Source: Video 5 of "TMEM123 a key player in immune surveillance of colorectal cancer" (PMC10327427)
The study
The authors study the membrane protein TMEM123 in human T lymphocytes that infiltrate colorectal cancer, using patient samples, migration assays, and co-cultures of T cells with cancer cells or patient-derived tumour organoids.

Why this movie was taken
It is part of the organoid co-culture experiments. Human colorectal cancer organoids were grown in Matrigel, and activated CD8 T cells from matched patients, labelled with CFSE and a fluorescent anti-TMEM123 antibody, were added. Co-cultures were filmed for up to 7 days, one round of images per hour, at 4x and 20x; this is probably a 20x field. The frames show a grey transmitted-light-like image with software overlays. The large red outline at right is the segmented organoid. The yellow-green outline and line are a tracked T cell object, described as a cluster enriched in TMEM123+ CD8 T cells, and its path. Smaller red and teal marks at left appear to be other tracks; their identity is not stated. Scale bar 100 µm. The file has 7 frames; their interval and whether the T cells had control treatment are not stated.

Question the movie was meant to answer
How do the tracked T cell objects behave over time in the presence of the organoid?

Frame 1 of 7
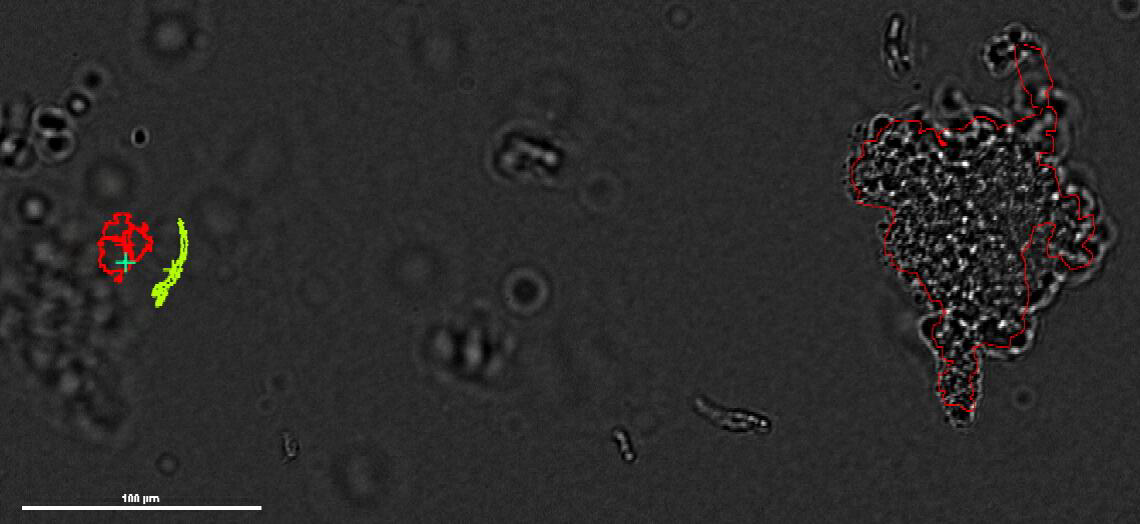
Activated CD8 T cells share a Matrigel bed with a colorectal cancer organoid from the same patient, so a T cell must crawl through the matrix before it can touch a tumour cell. In other 3D matrices, T cells move in an amoeboid way, with a ruffling leading edge, a rounded body and a trailing uropod (PMC2276041), and chemokines or chance encounters set the direction. A T cell that recognises tumour peptide on MHC class I normally stops, forms a synapse and releases perforin and granzymes. The experiment asks whether an object enriched in TMEM123+ T cells travels to the organoid and stays there.

At the start, the organoid is a compact, granular mass about 100 µm wide, with budding lobes and a narrow stalk, and no obvious collapse. The tracked T cell object lies roughly 280 µm from its near edge, so the two are not in contact. Its outline is curved and about 40 µm long, longer than one typical T cell, which fits several cells in a row or part of a cluster. Behind it lies a large, blurred group of rounded bodies, probably a T cell cluster at a different depth from the sharply focused organoid, so the true distance may exceed the gap seen here. Elongated bodies elsewhere in the gel could be polarised cells, but they are unmarked. One frame cannot show movement or direction.

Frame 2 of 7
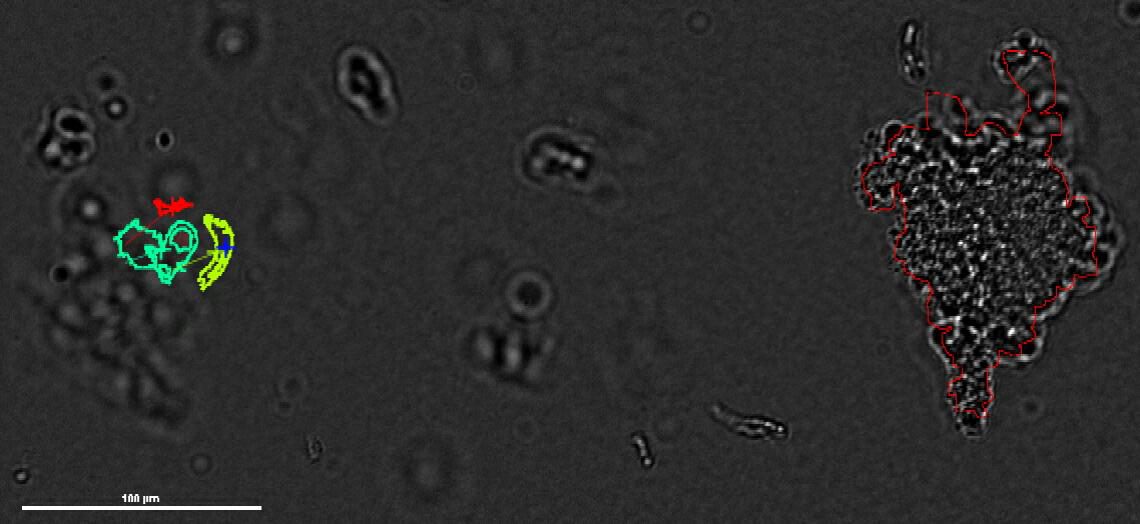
The tracked TMEM123-enriched T cell object is carried toward the organoid by movement of its surroundings, with no sign that it crawls there. It shifts about 18 µm toward the tumour and 8 µm sideways. However, the blurred cell group behind it moves about 24 µm the same way, as do blurred bodies well away from the group (25–28 µm). Most sharply focused bodies move only about 6–12 µm and the organoid about 4 µm. Cells at the group's depth are therefore probably riding a layer of gel or fluid that slides relative to the focal plane. Measured against its own group, the object falls about 6 µm behind and drifts sideways, which is the opposite of chemotaxis in this step.

Its outline becomes shorter and broader, which fits cells rounding up or rearranging within a cluster, though re-segmentation could do the same. The neighbouring outlines exchange track labels, so cell identity is uncertain there.

An oval body appears in the gel between them, having probably drifted into the focal plane. The organoid keeps its granular mass and stalk, and a gap of about 260 µm still rules out contact killing by this object.

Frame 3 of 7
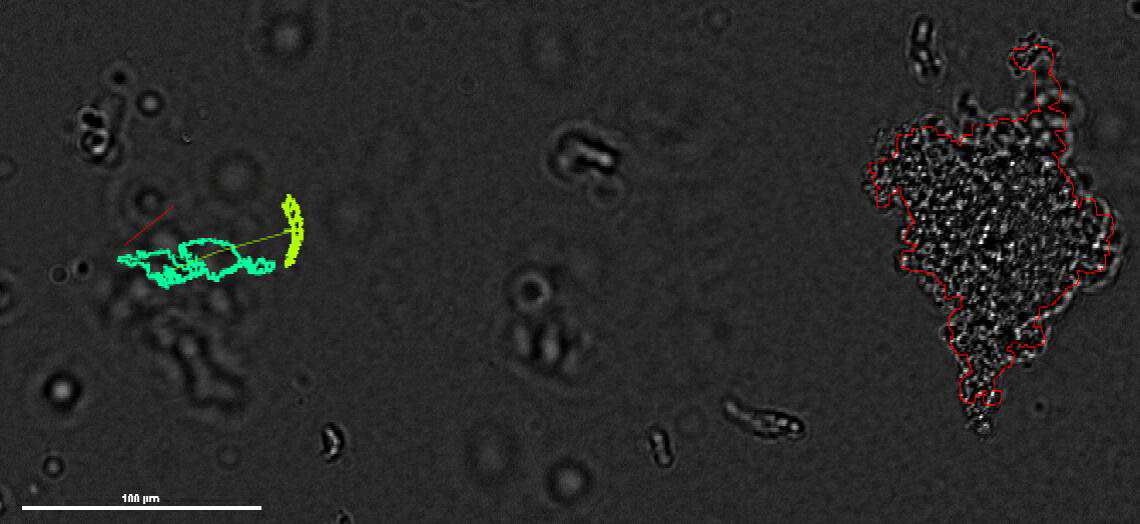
The tracked TMEM123-enriched T cell object advances about 33 µm toward the organoid, but most of this step is again shared by its group. The blurred cells behind it, and blurred bodies elsewhere, move about 24–26 µm the same way, while sharply focused bodies shift only about 5–11 µm and the organoid about 3 µm. Only about 10 µm is left as the object's own lead over its group, and it roughly makes up the ground lost in the previous step. Changes in where the outline is drawn could explain both, so this is weak evidence for crawling and cannot separate chemotaxis from a persistent random walk.

The object stays curved and becomes narrower, with its long side across the direction of travel. A crawling T cell usually elongates along its path, so this is probably a row of cells or the edge of a cluster. The neighbouring tracked object stretches out behind it, as if a loose group were spreading, although re-segmentation could also do this.

The oval body that appeared in the last frame is gone, so some bodies pass through this plane instead of being held in it. About 235 µm of gel still separates the object from the organoid, which remains compact, so contact killing by this object has not begun.

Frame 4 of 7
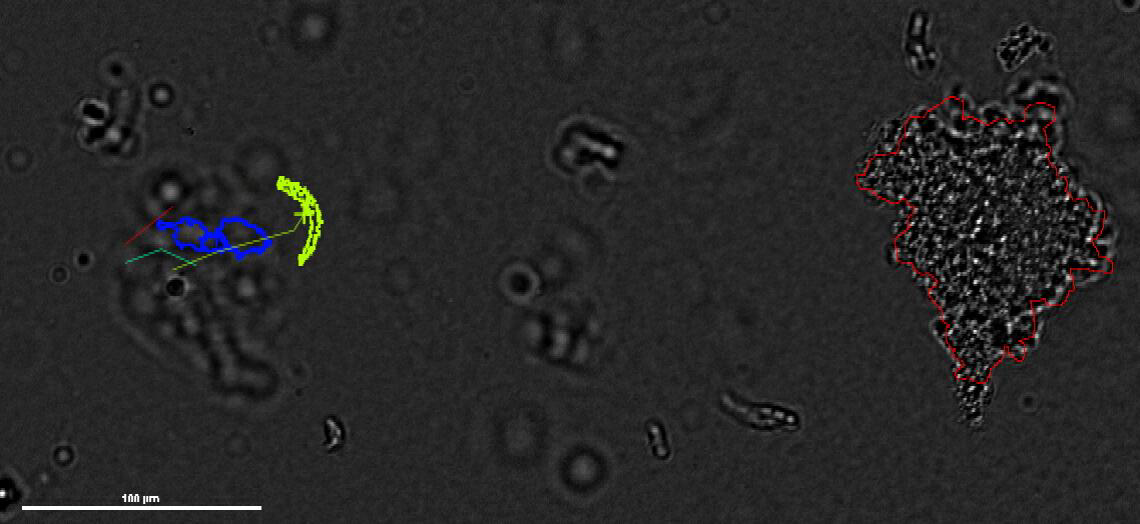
The tracked TMEM123-enriched object slows because the layer carrying it slows, and it curves into a longer crescent bulging toward the organoid. Its centre moves about 8 µm, mostly sideways, gaining only about 4 µm toward the tumour. The group behind it moves about 11 µm that way, as do blurred bodies elsewhere, while sharply focused bodies hardly advance. Measured against its own group, the object falls back about 7 µm, so it shows no tumour-directed crawling here.

The crescent follows the rim of the faint, rounded, out-of-focus group, so the edge-of-cluster reading now looks stronger than a single crawling cell. A dumbbell-shaped body within the group travels with it and keeps its shape almost exactly, which fits passive carriage better than an actively extending cell. The neighbouring outline changes track label again.

The gap narrows to about 225 µm, partly because the organoid shifts about 4 µm toward the cluster. The organoid's upper bud now appears separate, but its link may be out of focus. Without contact, this object cannot have cut it off.

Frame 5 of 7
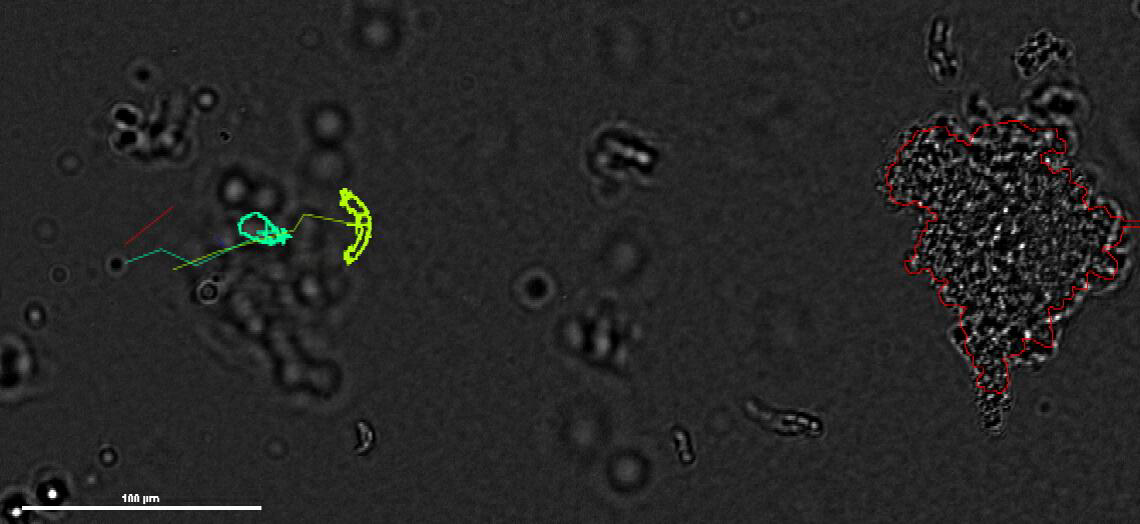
The tracked TMEM123-enriched object is carried along with its whole group again instead of crawling. It moves about 24 µm, mostly toward the organoid, while sharply focused bodies and the organoid shift roughly 8–14 µm the same way, a field-wide displacement that is not migration. The remaining 10 µm or so looks like tumour-directed movement, but the out-of-focus group behind the crescent moves about 27 µm with its arrangement almost unchanged, and blurred bodies far from it also move about 27 µm. A ring-shaped body nearer the organoid, defocused the opposite way and so probably on the other side of the focal plane, moves only about 7 µm. Displacement therefore follows depth, as expected if the gel or fluid slides in layers and cells ride with their own layer.

The crescent does not pull away from its group and ends slightly behind it, so neither crawling ahead nor outward spreading is supported here. The gap narrows to about 215 µm; the organoid stays compact and untouched by this object.

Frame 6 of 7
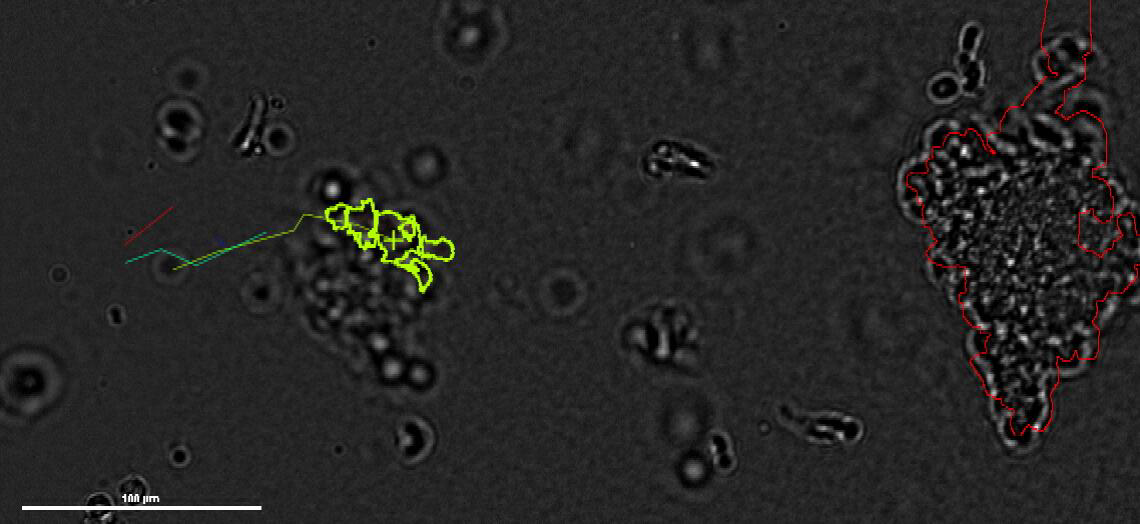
The TMEM123-enriched object now takes in more of its cell group, and drift rather than crawling probably accounts for its advance. Its centre moves about 15 µm toward the organoid, yet bodies in the group's far side and blurred bodies elsewhere move about 40 µm the same way, sharper bodies roughly 15–25 µm, and the organoid about 5–10 µm. This depth-dependent sliding supports last frame's drift reading.

Carried along at the group's pace, the old crescent would now lie at the object's leading tip and the neighbouring tracked object within its trailing part. That neighbour's outline is gone, so the two were probably merged by segmentation as the group came closer to focus, not by cells newly aggregating. The lobed outline, about 55 µm long, fits several adjoining T cells.

About 190 µm of gel still separates them. The organoid's rim shows more rounded cells and its stalk looks thicker, probably from a focal change; this object cannot have caused either by contact.

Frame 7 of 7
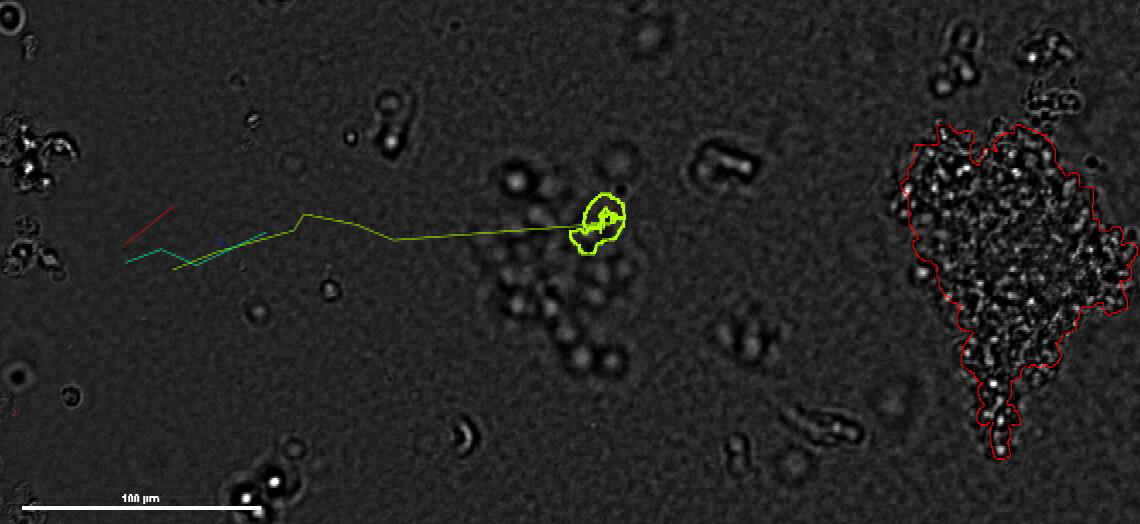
The TMEM123-enriched object makes its largest advance, about 87 µm toward the organoid, but passive transport probably explains nearly all of it. Rounded bodies on opposite sides of its group move about 77–80 µm the same way and keep their spacing, which independently crawling cells would be unlikely to do. The remaining 8 µm or so fits the outline shrinking to the old object's leading part. The frame interval is unknown, so a longer step need not mean faster transport.

Depth still sets the distance travelled. A strongly blurred body far outside the group moves about 85 µm and overtakes a sharp elongated body near the organoid, which shifts only about 5 µm, while the organoid's near edge hardly moves. The group's layer therefore slides even close to the tumour, as gel creep or fluid flow would do. If the organoid were pulling the gel inward, movement should be greatest beside it, as around contracting tumour spheroids in collagen (PMC7192581). What drives the sliding is not visible.

The organoid's stalk is narrow again, supporting a focal change; its upper cells look fragmented, but death cannot be judged. The object ends about 180 µm from its start, while its group has travelled about 200 µm, so it gained nothing on its own cells. The projected gap is near 115 µm, and the two are in differently focused planes, so the movie shows approach but neither contact nor chemotaxis.

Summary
T cells normally reach a tumour organoid by amoeboid crawling through the gel, recognise peptide on MHC class I, stop and kill. Only approach is visible here. Frame interval is not stated, so times are frame numbers.

In frames 1–4 the TMEM123-enriched object advances in uneven steps from a gap of about 280 µm to about 225 µm, but the blurred cell group behind it moves about 24, 24 and 11 µm in the same steps. The object falls behind its group by frame 2, leads by about 10 µm by frame 3 and falls back by frame 4. Its crescent follows the rim of the group, so it is probably part of a cluster and not one crawling cell. In frames 5–6 the group, blurred bodies and organoid all shift the same way, and the object probably merges with a neighbour by segmentation. By frame 7 it jumps about 87 µm, but group members travel nearly as far with their spacing kept. The track totals about 180 µm, against about 200 µm for the group, and leaves a gap near 115 µm. The organoid shifts about 20 µm and keeps its main mass.

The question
The movie answers the question partly. The tracked object moves toward the organoid and more than halves the projected gap (frames 1–7), but never touches it, so retention, synapse formation and killing by this object are untested. Passive transport probably explains the advance from the first step onward, because group members and blurred bodies across the field move with it. Over the whole movie the object does not outrun its own group. Its lead at frame 3 is small and soon lost, and outline changes could produce it. The group and the organoid are focused differently, so their distance in depth is unknown. Changing outlines and track labels weaken cell identity. No TMEM123 signal is visible, and no TMEM123-negative or organoid-free comparison is shown, so neither attraction to the tumour nor a role for TMEM123 follows.

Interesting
1. Bodies across the gel move in one direction by amounts that follow depth, not distance from the organoid. In frame 7 a strongly blurred body moves about 85 µm past a sharp one that shifts about 5 µm. The gel may be creeping, or fluid flowing, in layers. The pattern is fairly certain, its cause is not. An organoid pulling the gel is unlikely, since tumour spheroids in collagen deform the nearest matrix most (PMC7192581). Embedded beads imaged in z-stacks, with cell-free gels, would test this.

2. The cell group travels together, and in frame 7 shows separate rounded bodies where frame 6 looked granular. Adhesion may hold it together (blocking LFA-1 or ICAM-1 reduced clustering of activated mouse CD8 T cells; PMC6143661), or the gel may simply carry it. Loosening is uncertain because focus changes. Z-stacks with single-cell labels and LFA-1 blockade would test this.

3. The organoid's upper bud looks separate in frame 4, closer to joined in the blurred frame 6 and fragmented in frame 7, without contact from the tracked object. Shedding, death, unseen T cells or focus could explain it; confidence is low. Z-stacks with a caspase reporter, T cell tracking and organoid-only controls would help.

